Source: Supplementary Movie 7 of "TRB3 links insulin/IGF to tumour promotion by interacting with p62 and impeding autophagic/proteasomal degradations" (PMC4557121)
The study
The authors study TRB3 in human cancer cells and mice, and ask how it relates to protein degradation by autophagy and the proteasome. They also test Pep2-A2, a cell-penetrating peptide carrying a short segment of the autophagy receptor p62.

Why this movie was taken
It appears to be the no-peptide reference in a set of three; the other two show cells given a control peptide or Pep2-A2 for 12 h. The caption names only HepG2 cells (human liver cancer line), with no treatment. The cells express mRFP-GFP-LC3, delivered by adenovirus. The paper reads spots that are both red and green (yellow in the overlay) as autophagosomes, and red-only spots as autophagolysosomes; GFP, unlike mRFP, is generally dimmed by acid. Single merged-colour panel, live-cell imaging; the methods give one image every 5 s, played at 4 frames per second. No clock or scale bar is visible in the frames supplied.

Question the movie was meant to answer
Without peptide, what colours are the LC3 spots, and how do they move or change over time?

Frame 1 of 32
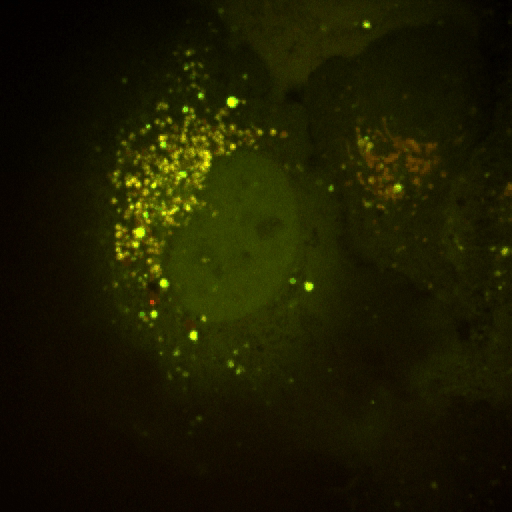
These HepG2 liver cancer cells carry mRFP-GFP-LC3, which follows autophagy from capture to digestion. LC3 is normally attached to lipid on the growing autophagosome membrane, where receptors such as p62 bind it and bring in cargo. When the autophagosome fuses with a lysosome, acid dims GFP while mRFP persists, so dual-signal spots are read as autophagosomes and mRFP-only spots as autophagolysosomes. The match is loose: in HEK293T cells, some vesicles already carrying a lysosomal marker kept both signals (PMC8732932). This apparently peptide-free reference asks how far LC3 vesicles progress, and how they move, over about two and a half minutes.

The main cell holds a large stock of LC3 vesicles, at least 150 of them, most crowded on one side of its nucleus, probably around the microtubule-organising centre where lysosomes also gather. Nearly all keep both signals, so their LC3 is not strongly acid-quenched; mRFP-only spots are few. One frame cannot tell rapid formation from slow fusion or weak acidification, and the few large, bright bodies could be clustered vesicles or aggregates of overexpressed LC3. Unattached LC3 fills the nucleus evenly except for darker areas, probably nucleoli.

The neighbouring cell differs: its perinuclear cluster is mRFP-dominant and partly elongated or tubular, consistent with LC3 in acidic autolysosomes, though many of its spots keep a little GFP. A compact dual-signal clump sits at the cluster's edge facing the main cell, and one bright GFP-rich vesicle lies at its lower margin. Autophagic state therefore varies between cells.

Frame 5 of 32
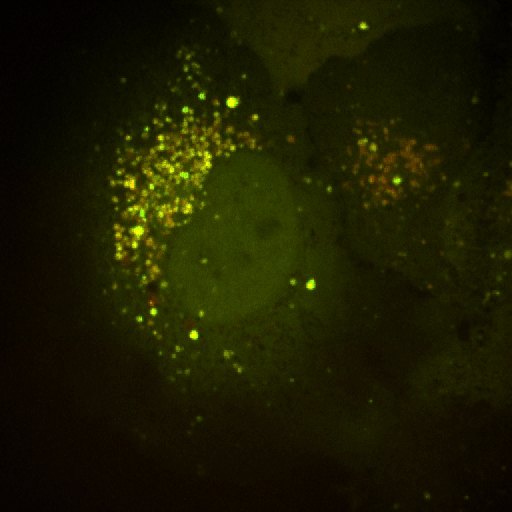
Over these 20 seconds, the main cell keeps its large dual-signal LC3 store beside the nucleus while individual vesicles shift within it. Most only jostle locally, as expected for crowded or tethered organelles. Above the nucleus, one dual-signal vesicle makes a quicker step toward the cluster's upper edge and then slows, while an mRFP-richer neighbour drifts slowly the other way. Such stop-and-go motion probably reflects brief motor-driven transport on microtubules, though neither the motors nor the tracks are labelled.

No wholesale loss of GFP accompanies this movement, so the store is not acidifying en masse. One bright body beside the nucleus fades in both signals; leaving the focal plane explains that better than acid quenching, which should spare mRFP.

In the neighbouring cell, the elongated mRFP-dominant structures give way to a more punctate pattern without regaining GFP. Probably acidic tubules are breaking up or reorienting, but a slight focus change could also do this.

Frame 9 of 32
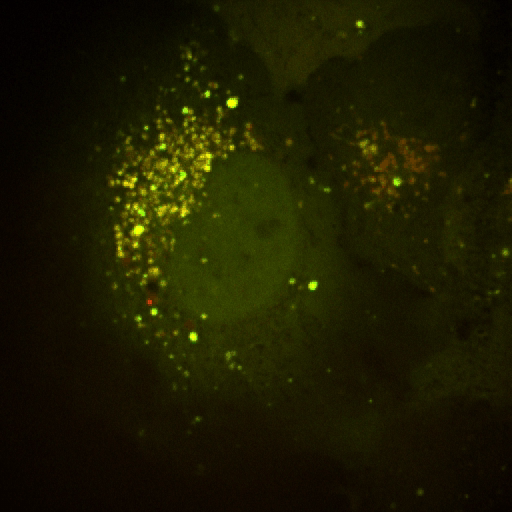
The main cell's LC3 store is holding steady: over these 20 seconds its vesicles keep rearranging locally but retain both signals, with no sign of progressive GFP loss. Next to a round region that excludes LC3, perhaps a vacuole or lipid droplet, one small mRFP-dominant body returns to the compact, GFP-poor look it had at the start of the movie, after carrying a trace of GFP in the previous note's frame. Because the change has reversed, brief overlap of an acidic compartment with a GFP-bearing vesicle fits better than an autophagosome seen turning acidic; focus, or compression of so small a spot, could also contribute.

The dual-signal vesicle that had stepped above the nucleus leaves its position within one 5-second step. A dimmer, somewhat mRFP-richer spot then sits just back toward the store and stays there, probably the same vesicle after a short return trip. No mRFP-only remnant marks the old position, so transport explains the disappearance better than quenching in place, and the stop-and-go motion can reverse.

In the neighbouring cell, elongated and branched mRFP-dominant structures are visible again. This weakens my earlier suggestion that tubules were breaking up; shifting, reorienting or reconnecting acidic compartments fit better, though focus may contribute. They still show little GFP, so the difference between the two cells persists.

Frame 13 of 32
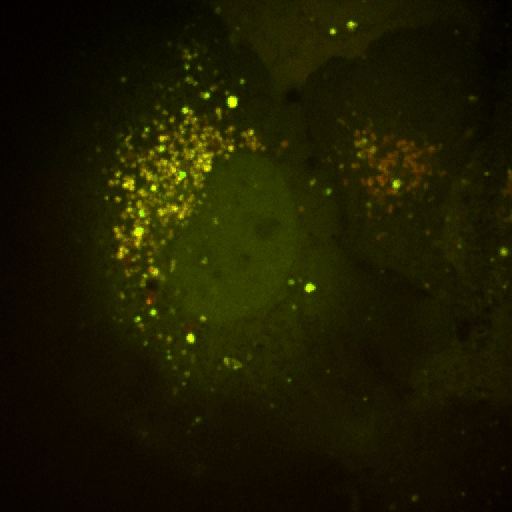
The main cell still holds its LC3 vesicles at a largely GFP-retaining stage: the perinuclear store jostles without progressive quenching. The large bright bodies barely move and stay GFP-rich, consistent with bulky clusters or LC3 aggregates. Below the nucleus, a loose group of dual-signal vesicles draws into a tighter, ring-like cluster, probably through local transport or tethering; fusion cannot be resolved.

Beside the LC3-excluding region, the compact mRFP-only spot again picks up some GFP, within the broader faint mRFP patch around it. This repeats the earlier change in the opposite direction from quenching, so a dual-signal vesicle overlapping or briefly docking on an acidic compartment remains the better reading.

In the cell above, a faint LC3 spot shifts and brightens within about 10 seconds, more likely entering focus than forming anew, since autophagosomes usually take minutes to build. The neighbour's mRFP-dominant compartments look punctate again, so their shape change is reversible, favouring reorientation or focus over lasting fragmentation.

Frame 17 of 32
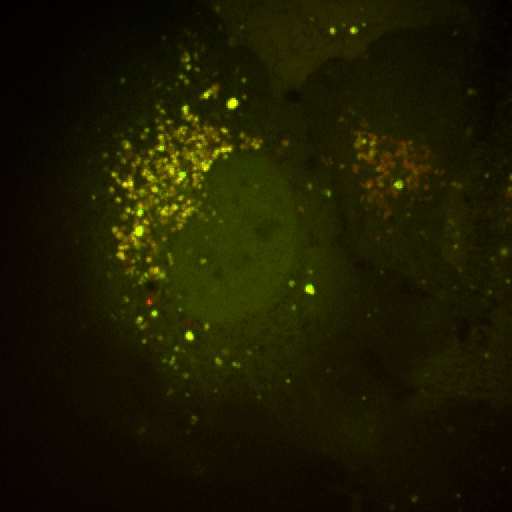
The main cell's LC3 vesicles keep meeting and parting without an obvious loss of GFP across the store. At the top of the perinuclear cluster, an elongated, mRFP-richer structure moves outward over about 10 seconds, then slows and ends beside a dual-signal vesicle that has hardly moved. Transport probably brings such compartments together, and a more acidic one meeting an autophagosome could precede fusion, but both stay distinguishable and the vesicle keeps its GFP.

Below the nucleus, the ring-like group opens and separates into discrete dual-signal spots, so that clustering was temporary and did not lead to complete fusion.

Beside the LC3-excluding region, the compact mRFP-only spot is back. Having lost and regained this appearance, it fits an acidic compartment briefly overlapped by a GFP-bearing vesicle better than stable docking, though rapid quenching cannot be excluded.

The neighbour's mRFP-dominant compartments again look partly linked, with no general recovery of GFP.

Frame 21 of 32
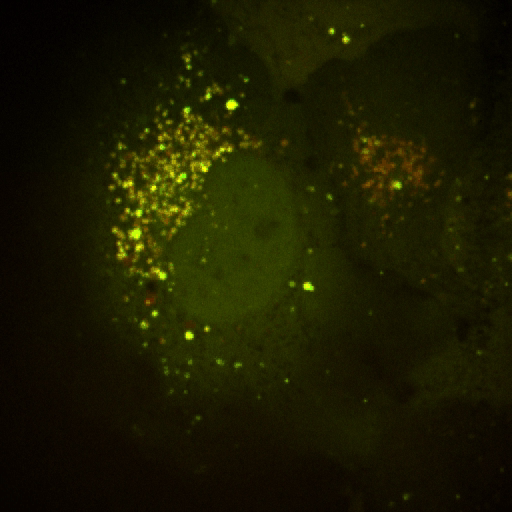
The main cell still keeps its LC3 vesicles in a state where GFP survives: over these 20 seconds the perinuclear store reshuffles locally without progressive quenching. The mRFP-richer structure that travelled to a dual-signal vesicle at the top of the cluster stays close by, but the two remain distinguishable and GFP persists, so contact has not visibly led to fusion and acidification.

In the cell above, the larger of two dual-signal vesicles swings below and toward its nearly stationary partner, shortening the gap between their centres by about a fifth. The partner's stillness shows this is vesicle movement rather than drift of the whole cell, probably slow transport or a loose tether. Both keep their GFP.

On the main nucleus's far side from the store, a wider, faint LC3 body carrying both signals comes into view beside a bright vesicle and separates slightly from it. Its arrival within 10 seconds suits a large vesicle entering focus better than a new autophagosome.

Beside the LC3-excluding region, the mRFP-only spot stays compact for most of the interval, then becomes dimmer and broader with a little GFP. This repeated reversal argues against one-way quenching; transient overlap or focus changes fit better. The neighbour's acidic compartments stay mRFP-dominant, with a sparse, partly elongated chain at their outer edge, possibly a tubule or vesicles sharing a track.

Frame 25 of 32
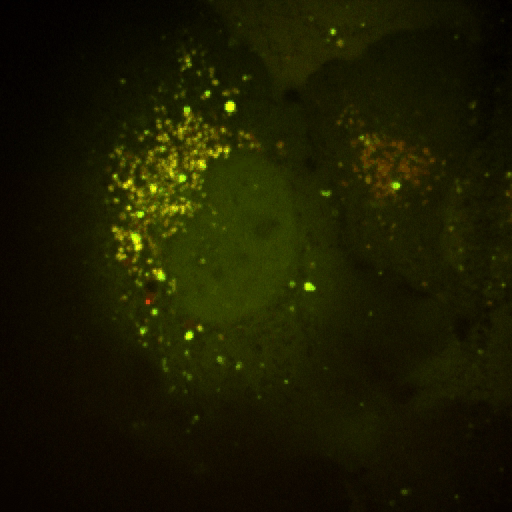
The main cell's LC3 vesicles now show a clear encounter on the far side of the nucleus from the main store. Two GFP-rich vesicles close the gap between them within about 15 seconds, then form one elongated body that persists to the end of the interval. Its retained GFP fits two non-acidic autophagosomes docking or beginning to fuse with each other; contact and membrane fusion look alike at this resolution.

In the cell above, the vesicle that had been approaching its partner comes closer still and fades over about 15 seconds, while the partner holds its brightness. Its GFP falls to about a third and its mRFP to under half, which tips its balance slightly toward mRFP. Acid quenching after lysosome fusion should spare mRFP, so loss of both signals fits movement out of the focal plane better, though partial quenching on top of it cannot be excluded.

At the top of the main store, mRFP-richer spots now lie apart from the dual-signal vesicle, which still has GFP, so that earlier contact probably did not end in fusion. The store as a whole, and the neighbour's mRFP-dominant cluster, keep their signal balance.

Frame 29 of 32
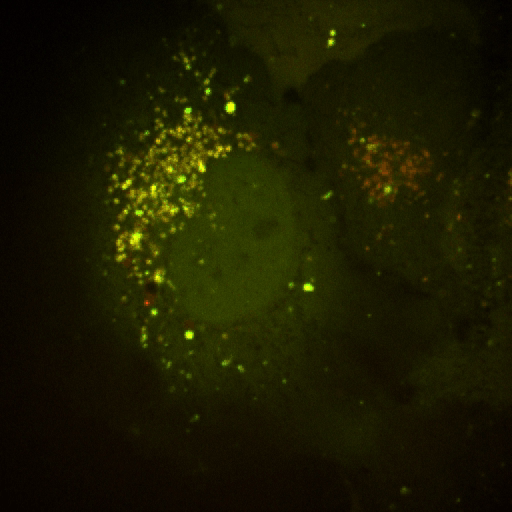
The vesicle that had faded in the cell above recovers: both signals return to their earlier levels within about 10 seconds, as it slides to sit just below its steady partner. An acidified compartment would not be expected to recover GFP so quickly, so movement through focus explains the whole episode, including the slight shift toward mRFP at its dimmest.

In the neighbouring cell, the GFP-rich vesicle at the edge of the mRFP-dominant cluster moves along that edge and dims. GFP falls a little sooner, but mRFP follows, to about half its starting level. The recovered vesicle showed the same pattern, so defocus is the better reading here too, and quenching is not needed.

Between the main nucleus and that neighbour, the elongated GFP-rich body turns by about 45 degrees as one unit without lengthening or splitting, consistent with joined vesicles or a single elongated one. Above the nucleus, a small mRFP-richer spot comes to the rim of the large GFP-rich body and stays there; the large body keeps its GFP, so this contact has brought no visible quenching. The main store still jostles and keeps both signals, and the mRFP-only spot beside the LC3-excluding region persists.

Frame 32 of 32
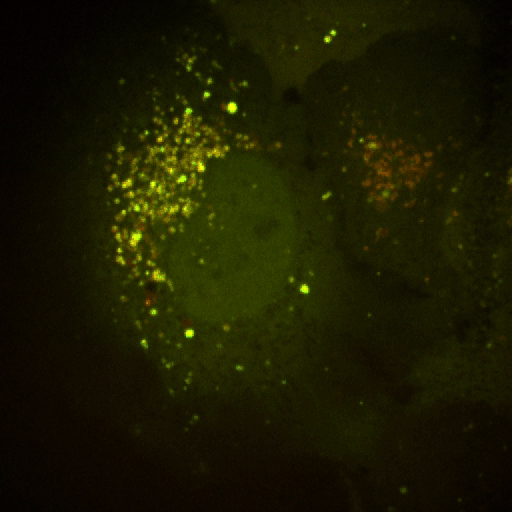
The main cell ends the movie as it began, with a large perinuclear store of LC3 vesicles that jostle locally and keep both signals. Between this store and the nucleus, a faint, curved structure that has been present for at least the last minute now looks sharper and mRFP-richer, probably an acidic tubule or aligned autolysosomes coming better into focus. The mRFP-richer material already touching the large GFP-rich body above the nucleus slides around its rim, and the large body keeps its GFP, so lasting contact again brings no visible quenching.

In the cell above, the recovered vesicle swings around its steady partner with both signals intact, as expected for loosely tethered autophagosomes. The neighbour's GFP-rich vesicle dims further, and by the end both its signals are down to about a seventh of their level before it moved, in the same proportion as before. Acidification should have left an mRFP spot behind, so this vesicle most likely left the focal plane.

Over two and a half minutes, then, LC3 vesicles move and meet often, but no convincing autophagosome-to-autolysosome conversion appears. That is too short to call flux blocked, and the mRFP-dominant neighbour suggests that acidic LC3 compartments can form in these cells.

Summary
In these HepG2 cells, mRFP-GFP-LC3 marks autophagosomes and, once acid dims GFP, the autolysosomes they become after fusing with lysosomes. The main cell held a crowded perinuclear store of LC3 vesicles from 0 to 155 s. Most jostled locally, some made stop-and-go steps that were probably microtubule-based, and the store kept both signals throughout. Meetings were frequent and mostly inconclusive: an mRFP-richer structure reached a dual-signal vesicle by about 80 s, and the two were apart again by 120 s. Across the nucleus from the store, two GFP-rich vesicles came together between 100 and 120 s; the elongated body they formed turned by about 45 degrees as one unit by 140 s and stayed joined to 155 s. In the cell above, one vesicle gradually approached another and stayed beside it. On the way it faded in both signals around 115–120 s and recovered both by about 130 s, as expected for passage through focus. The neighbouring cell kept an mRFP-dominant cluster that shifted between linked and punctate forms. A GFP-rich vesicle at its edge dimmed late, but lost mRFP as fully as GFP, so it probably left focus rather than acidified.

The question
Partly answered. Without peptide, nearly all LC3 spots in the main cell carry both signals, with few mRFP-only spots; by the paper's reading these are mostly autophagosomes, although early autolysosomes can also keep both signals (PMC8732932). The neighbour's spots are shifted toward mRFP, some with residual GFP. Frames 1, 9, 17, 25 and 32 all show this contrast. Spots jostle, occasionally travel, and meet and part, as around frames 17–25. Among about 200 main-cell vesicle tracks of at least 40 s, none lost GFP lastingly while holding mRFP. In the neighbour a few faint spots drifted toward mRFP, but they overlap too much to call conversions. The movie therefore describes colour and short-term movement well. It cannot show how fast autophagosomes mature, because 155 s in one focal plane is too short and vesicles leave focus. By the same measure, mRFP-only spots made up about 5–8% of this field, 14–22% of the Pep2-con companion and about 80% of the Pep2-A2 companion. That suggests many more acidic compartments with Pep2-A2, but each movie shows one field of a few cells, and display settings may differ.

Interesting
1. Adjacent cells keep different LC3 states throughout. This could reflect different lysosomal acidity, fusion capacity or reporter dose. I am confident of the difference, not its cause. Label lysosomes with LAMP1 and a pH probe, measure reporter level per cell, and add bafilomycin A1, which should restore GFP in acidic compartments.

2. GFP-rich vesicles pair stably: one pair turns as a single body, and in the cell above two vesicles approach and then stay together. Autophagosomes may tether or fuse with each other before meeting lysosomes. My confidence is moderate for association and low for fusion. Fast volumetric super-resolution imaging or correlative electron microscopy would separate these.

3. Nearly stationary mRFP-only patches persist beside the LC3-excluding region and beside a GFP-rich body below the nucleus, which keeps its GFP. They could be old autolysosomes, lysosomes contacting lipid droplets, or autofluorescent lipofuscin. The persistence is clear; the identity is a guess. Image uninfected cells for autofluorescence, then add lipid-droplet dye and LAMP1.

